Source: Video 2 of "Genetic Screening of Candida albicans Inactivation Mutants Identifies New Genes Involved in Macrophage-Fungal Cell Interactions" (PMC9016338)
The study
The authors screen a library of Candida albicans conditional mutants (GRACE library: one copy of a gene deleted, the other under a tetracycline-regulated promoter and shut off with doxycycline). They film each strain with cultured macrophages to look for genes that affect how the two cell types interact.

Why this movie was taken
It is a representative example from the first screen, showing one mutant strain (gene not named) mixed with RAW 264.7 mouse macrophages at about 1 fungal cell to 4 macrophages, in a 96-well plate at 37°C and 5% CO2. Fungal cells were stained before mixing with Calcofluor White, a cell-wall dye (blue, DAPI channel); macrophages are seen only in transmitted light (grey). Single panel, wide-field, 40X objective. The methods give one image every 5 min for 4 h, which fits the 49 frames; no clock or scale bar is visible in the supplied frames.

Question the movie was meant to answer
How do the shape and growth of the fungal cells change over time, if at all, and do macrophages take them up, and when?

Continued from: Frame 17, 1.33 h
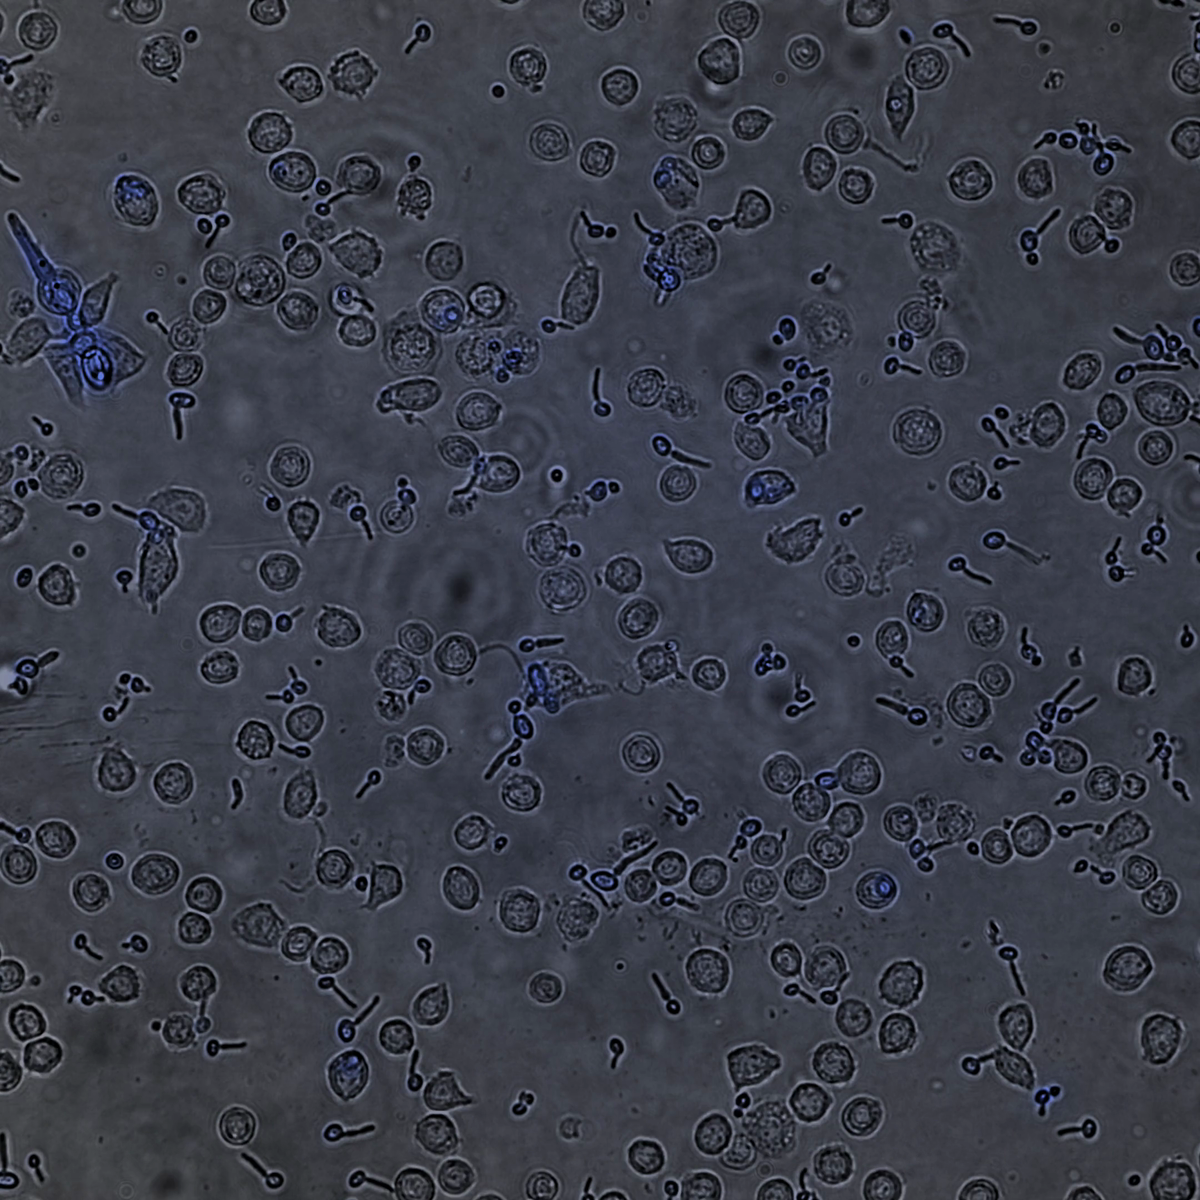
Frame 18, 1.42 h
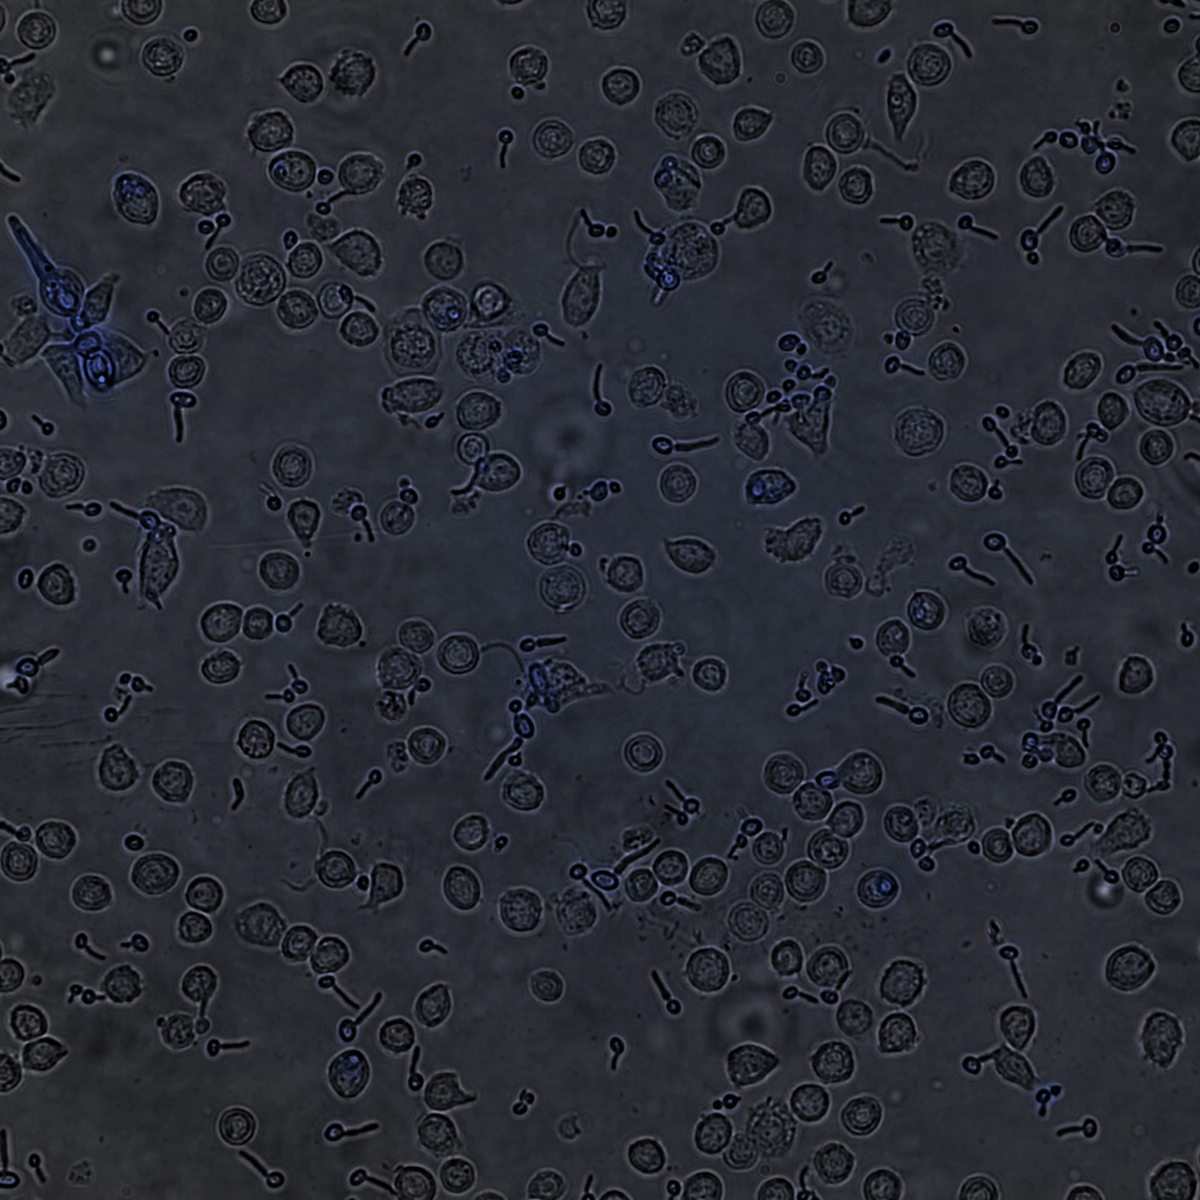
The macrophages tighten their hold on fungus they have already contacted. Left of the field's centre, the oval macrophage carries its engulfment further: the fungal cell and tube that bulged from its leading end at 1.33 h are now largely merged into its outline. Calcofluor is faint there but stays above the level at the opposite end, as expected of a thinly stained cell. Just below, one macrophage rounds up, while the one on the other side of their shared tubed cell now overlaps the labelled mother, with the tube still projecting.

Right of and below the field's centre, a nearly round macrophage draws out toward the labelled cell lodged between it and its neighbour, whose germ tube it had already covered, probably by local actin-driven extension. In the upper left, another changes from ragged-edged to teardrop-shaped, pointing at a granular fragment rather than at clear fungus, so such polarisation need not mean it has found *Candida*.

Nearby, a labelled fungal cell that was out of focus now lies at the edge of a rounded macrophage, its germ tube projecting outside. This is partial uptake or attachment, of uncertain start.

Germ tubes persist but barely lengthen, and several swing or drift with their loosely attached mothers.

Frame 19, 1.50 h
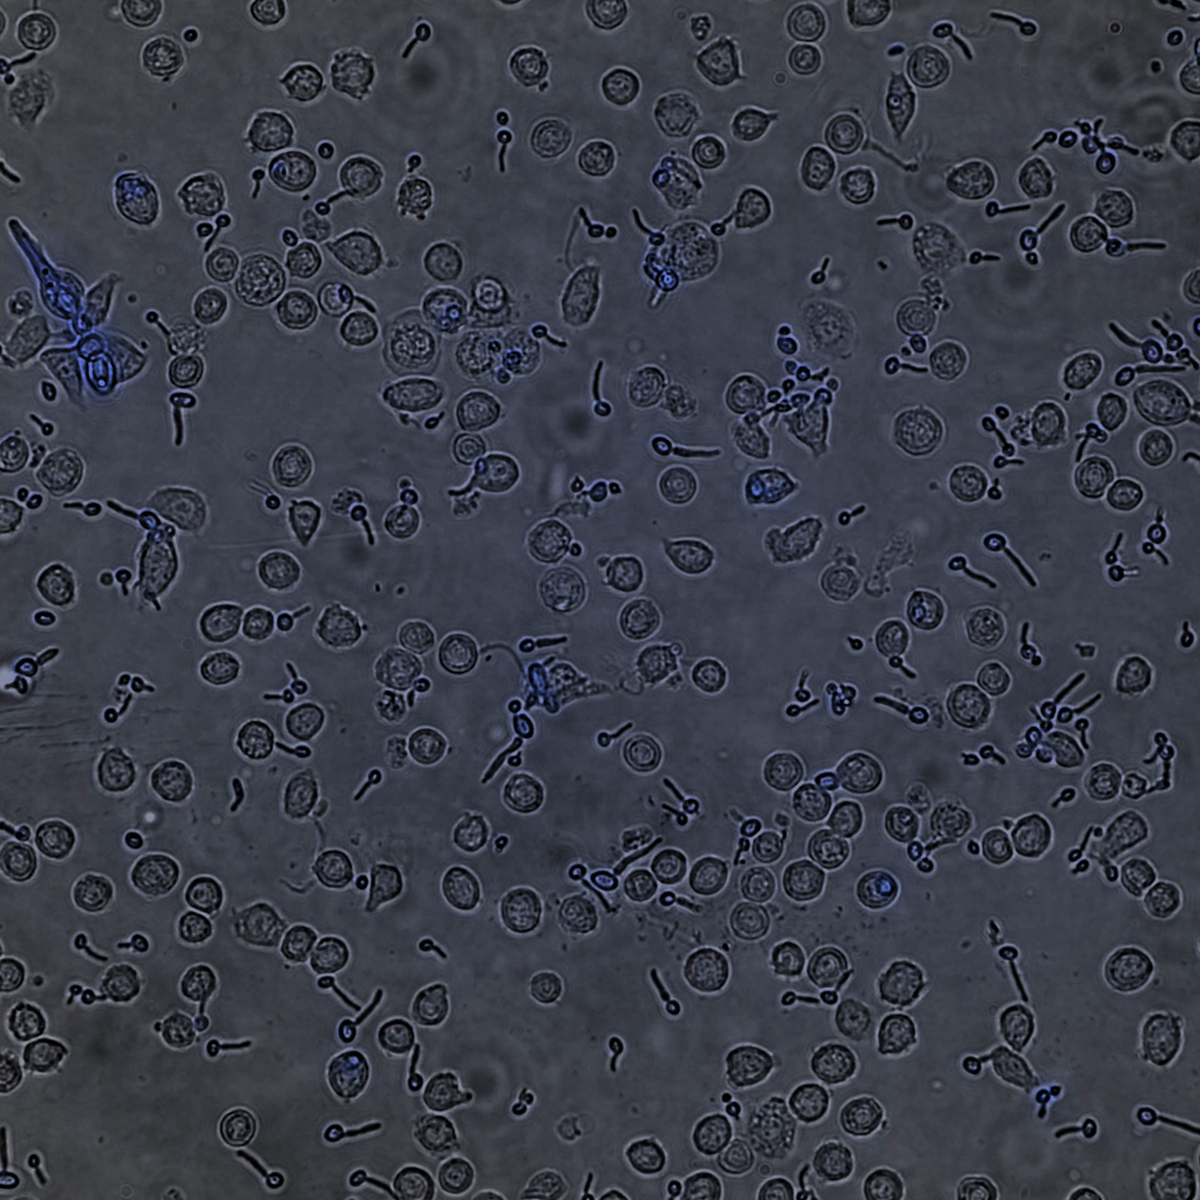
One engulfment appears to finish over these five minutes. Left of centre, the oval macrophage smooths the lobed end that had closed over a tubed fungal cell: no fungus now projects, and weak Calcofluor stays at that end. Membrane extension has probably given way to retraction of the spent cup, although widefield imaging cannot prove that the phagosome is sealed. From first touch at 1.25 h, this took about 15 minutes.

Other encounters remain partial. Right of and below centre, one macrophage changes from a compact, irregular shape to an oval stretched along a labelled fungal cluster, probably by actin-driven spreading, but the fungus stays outside. The macrophage that covered the wedged cell's tube still leaves the labelled mother outside. The group above centre also still projects, germ tube included, so that engulfment remains incomplete. The ragged macrophage right of centre keeps its lobed edge.

Germ tubes persist with little measurable lengthening. One left of the shared cluster swings about its mother cell, and tubed cells newly appear beside macrophages, so drift and settling still bring the partners together.

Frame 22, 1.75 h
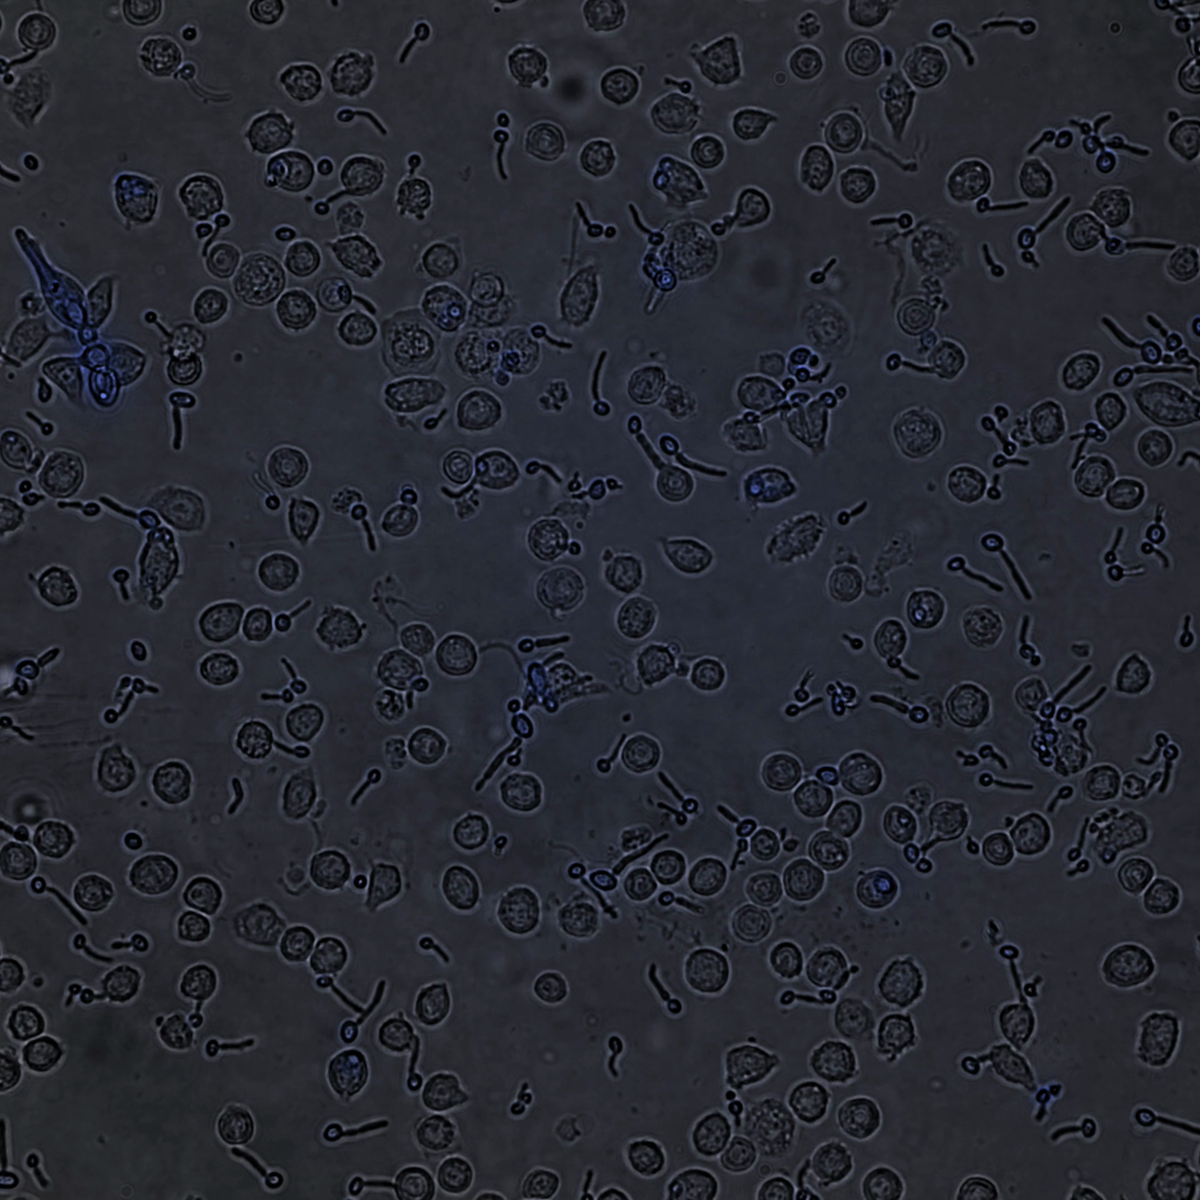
Germ tubes keep extending, and uptake advances at a few sites only. Fifteen minutes is long enough to see modest growth: tubes on several free cells in the right half are longer than at 1.50 h, so tip growth had been too small to resolve in five-minute steps.

Left of and above centre, the macrophage overlapping a labelled mother since 1.42 h now holds it within its outline, while the tube lies outside along a neighbour. This is mother-first, partial engulfment. Near the centre, a short stub now projects beyond the far edge of the macrophage that took up a yeast group by 0.42 h. It is probably a germ tube pushing out from the loaded fungus.

Near the right edge, the smooth oval macrophage beside a large tubed cluster becomes granular and ragged, with fungus along its flank. It may be ruffling onto the cluster, though early damage could look similar; most tubes still project.

Contact alone remains insufficient. Near the centre, a newly arrived cell lies with its tube against a macrophage by 1.58 h, yet that macrophage stays round. The group above centre still projects, so its engulfment remains incomplete.

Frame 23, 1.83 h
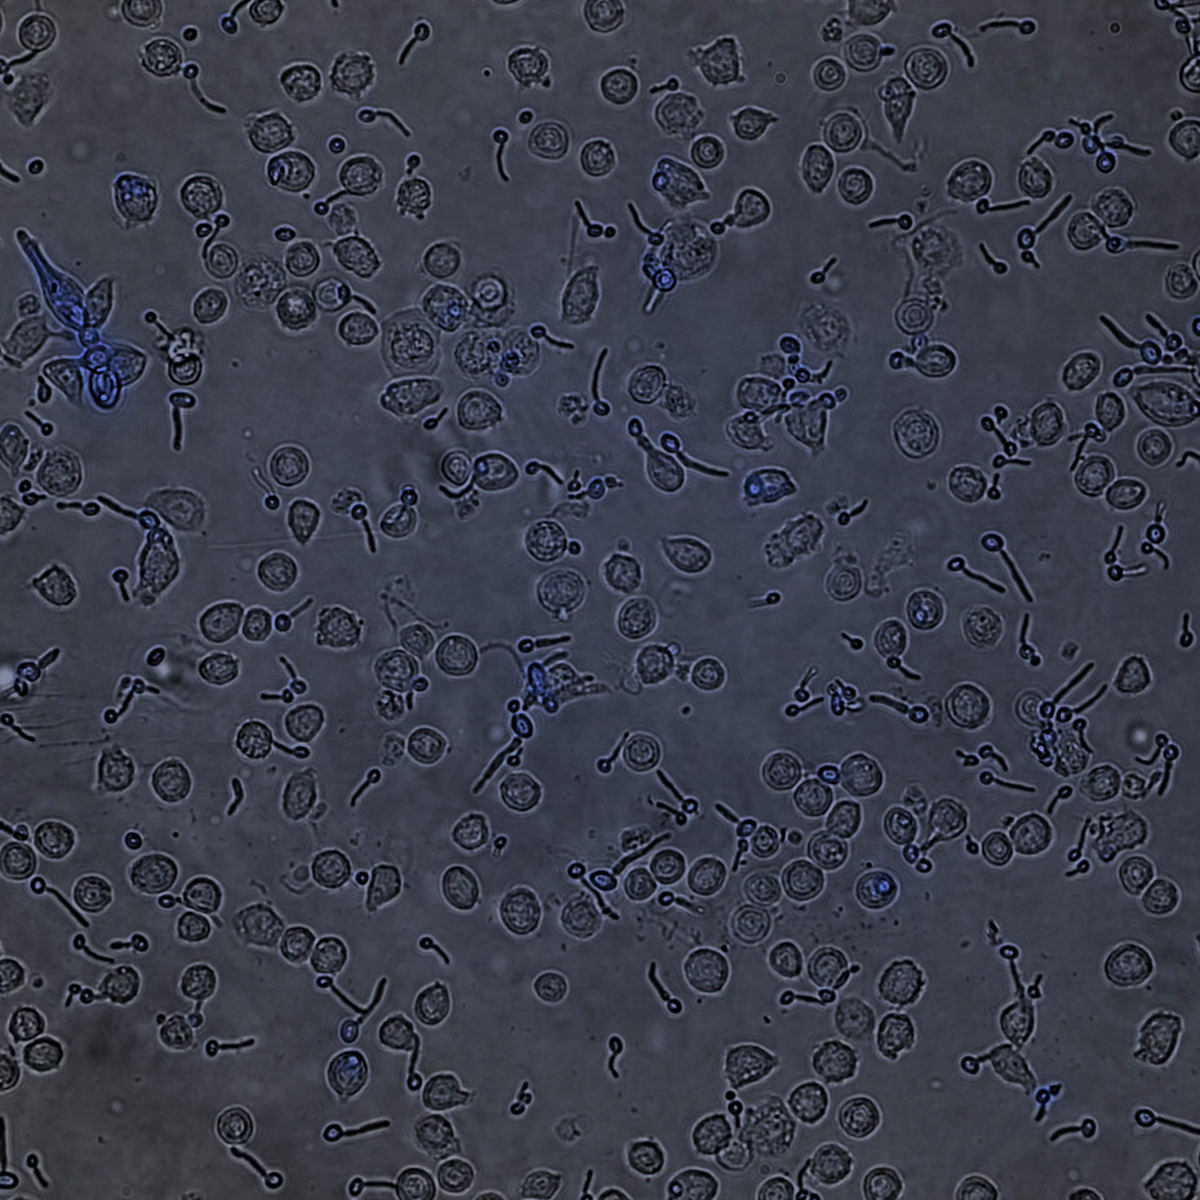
At least two macrophages now respond to germ tubes that already touched them, drawing themselves out along the tube toward the mother cell. Near the centre, the macrophage that had stayed round against a tube since 1.58 h becomes pear-shaped, its narrow end covering much of that tube while the mother remains outside. Right of centre, in the upper half, another round macrophage becomes oval and closes most of the gap to its tubed cell. This looks like tip-first engulfment, with receptor-triggered actin probably advancing membrane along the newly made wall, but neither uptake is complete. In the lower right, a third macrophage also tapers more along an attached tube; it is the cell that blebbed at 0.50-0.75 h, so that blebbing was not fatal.

This corrects my reading that the central contact was insufficient: uptake there began after a lag of at least 10 minutes, then changed the cell's shape within five.

Between the central macrophage and the right half, another macrophage that had been round beside a yeast cluster is now oval, with faint label inside its cluster-facing end, probably a small yeast being taken in. Free germ tubes do not measurably lengthen.

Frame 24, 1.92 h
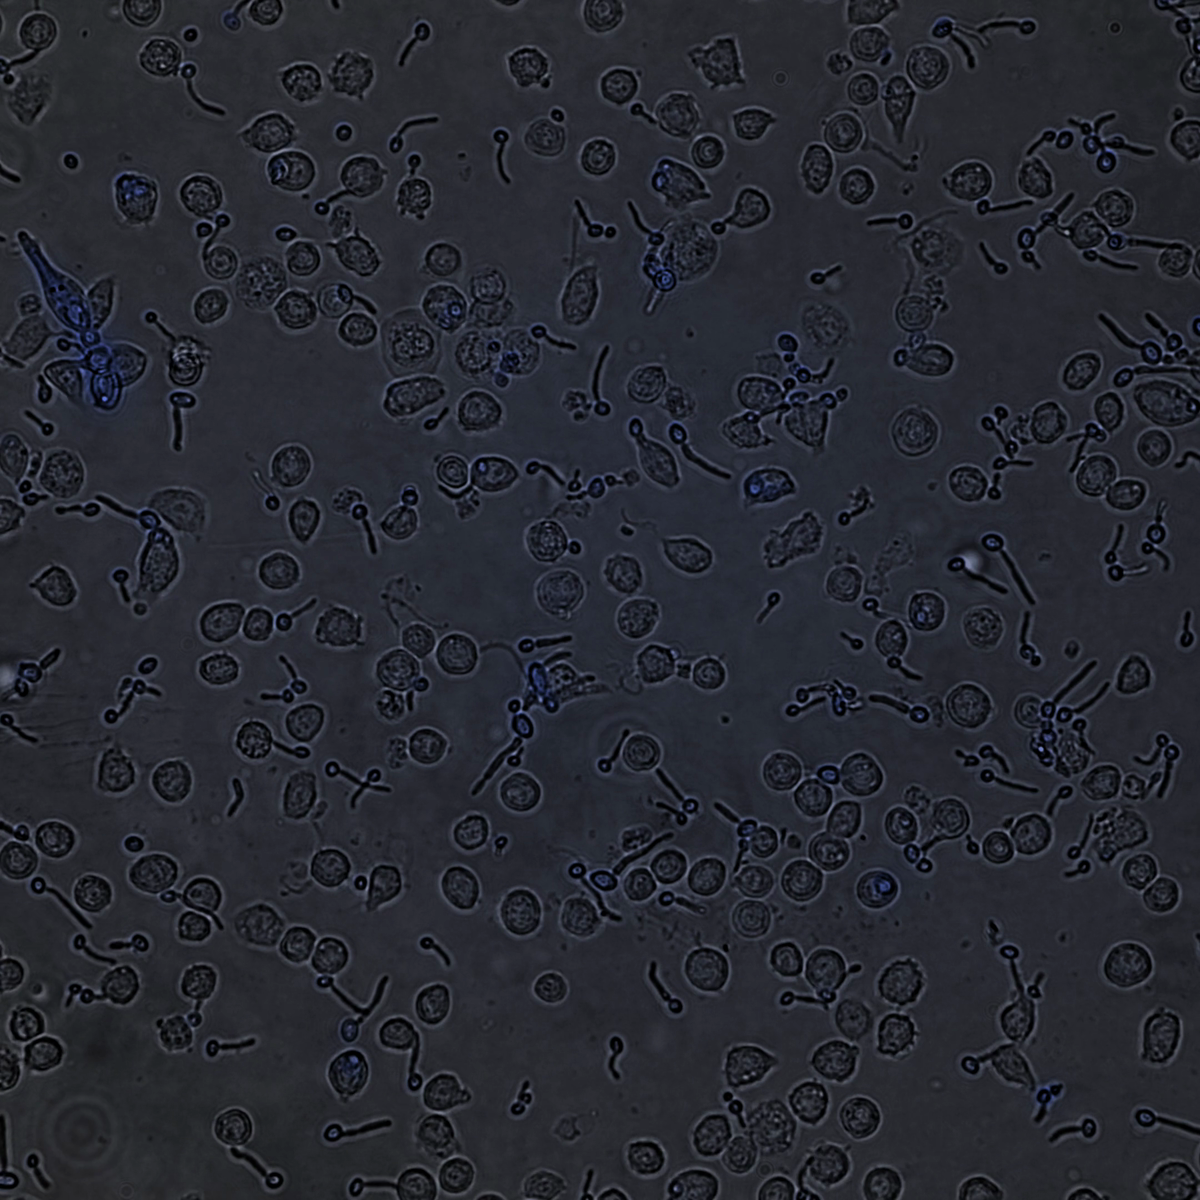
The central macrophage is carrying its tip-first uptake further. Pear-shaped at 1.83 h, it is now a narrow spindle aligned with the germ tube, with its leading neck close to the mother cell and its opposite end newly tapered. Actin-driven membrane is probably still advancing along the tube. The enclosed tip may also be straining the far side, though I cannot trace the tube inside. The mother remains outside, so engulfment is partial.

A second macrophage, right of centre in the upper half, has changed from oval to pear-shaped and now narrows against its fungal cell. That directed change in both cells favours a sustained response to contact over passing shape fluctuations.

Other encounters look passive: free tubed cells drift together, in one place joining a cluster and in another crossing over each other, while a macrophage near the right edge shifts against a tube tip without reshaping. Free tubes do not measurably lengthen, and I see no completed uptake.

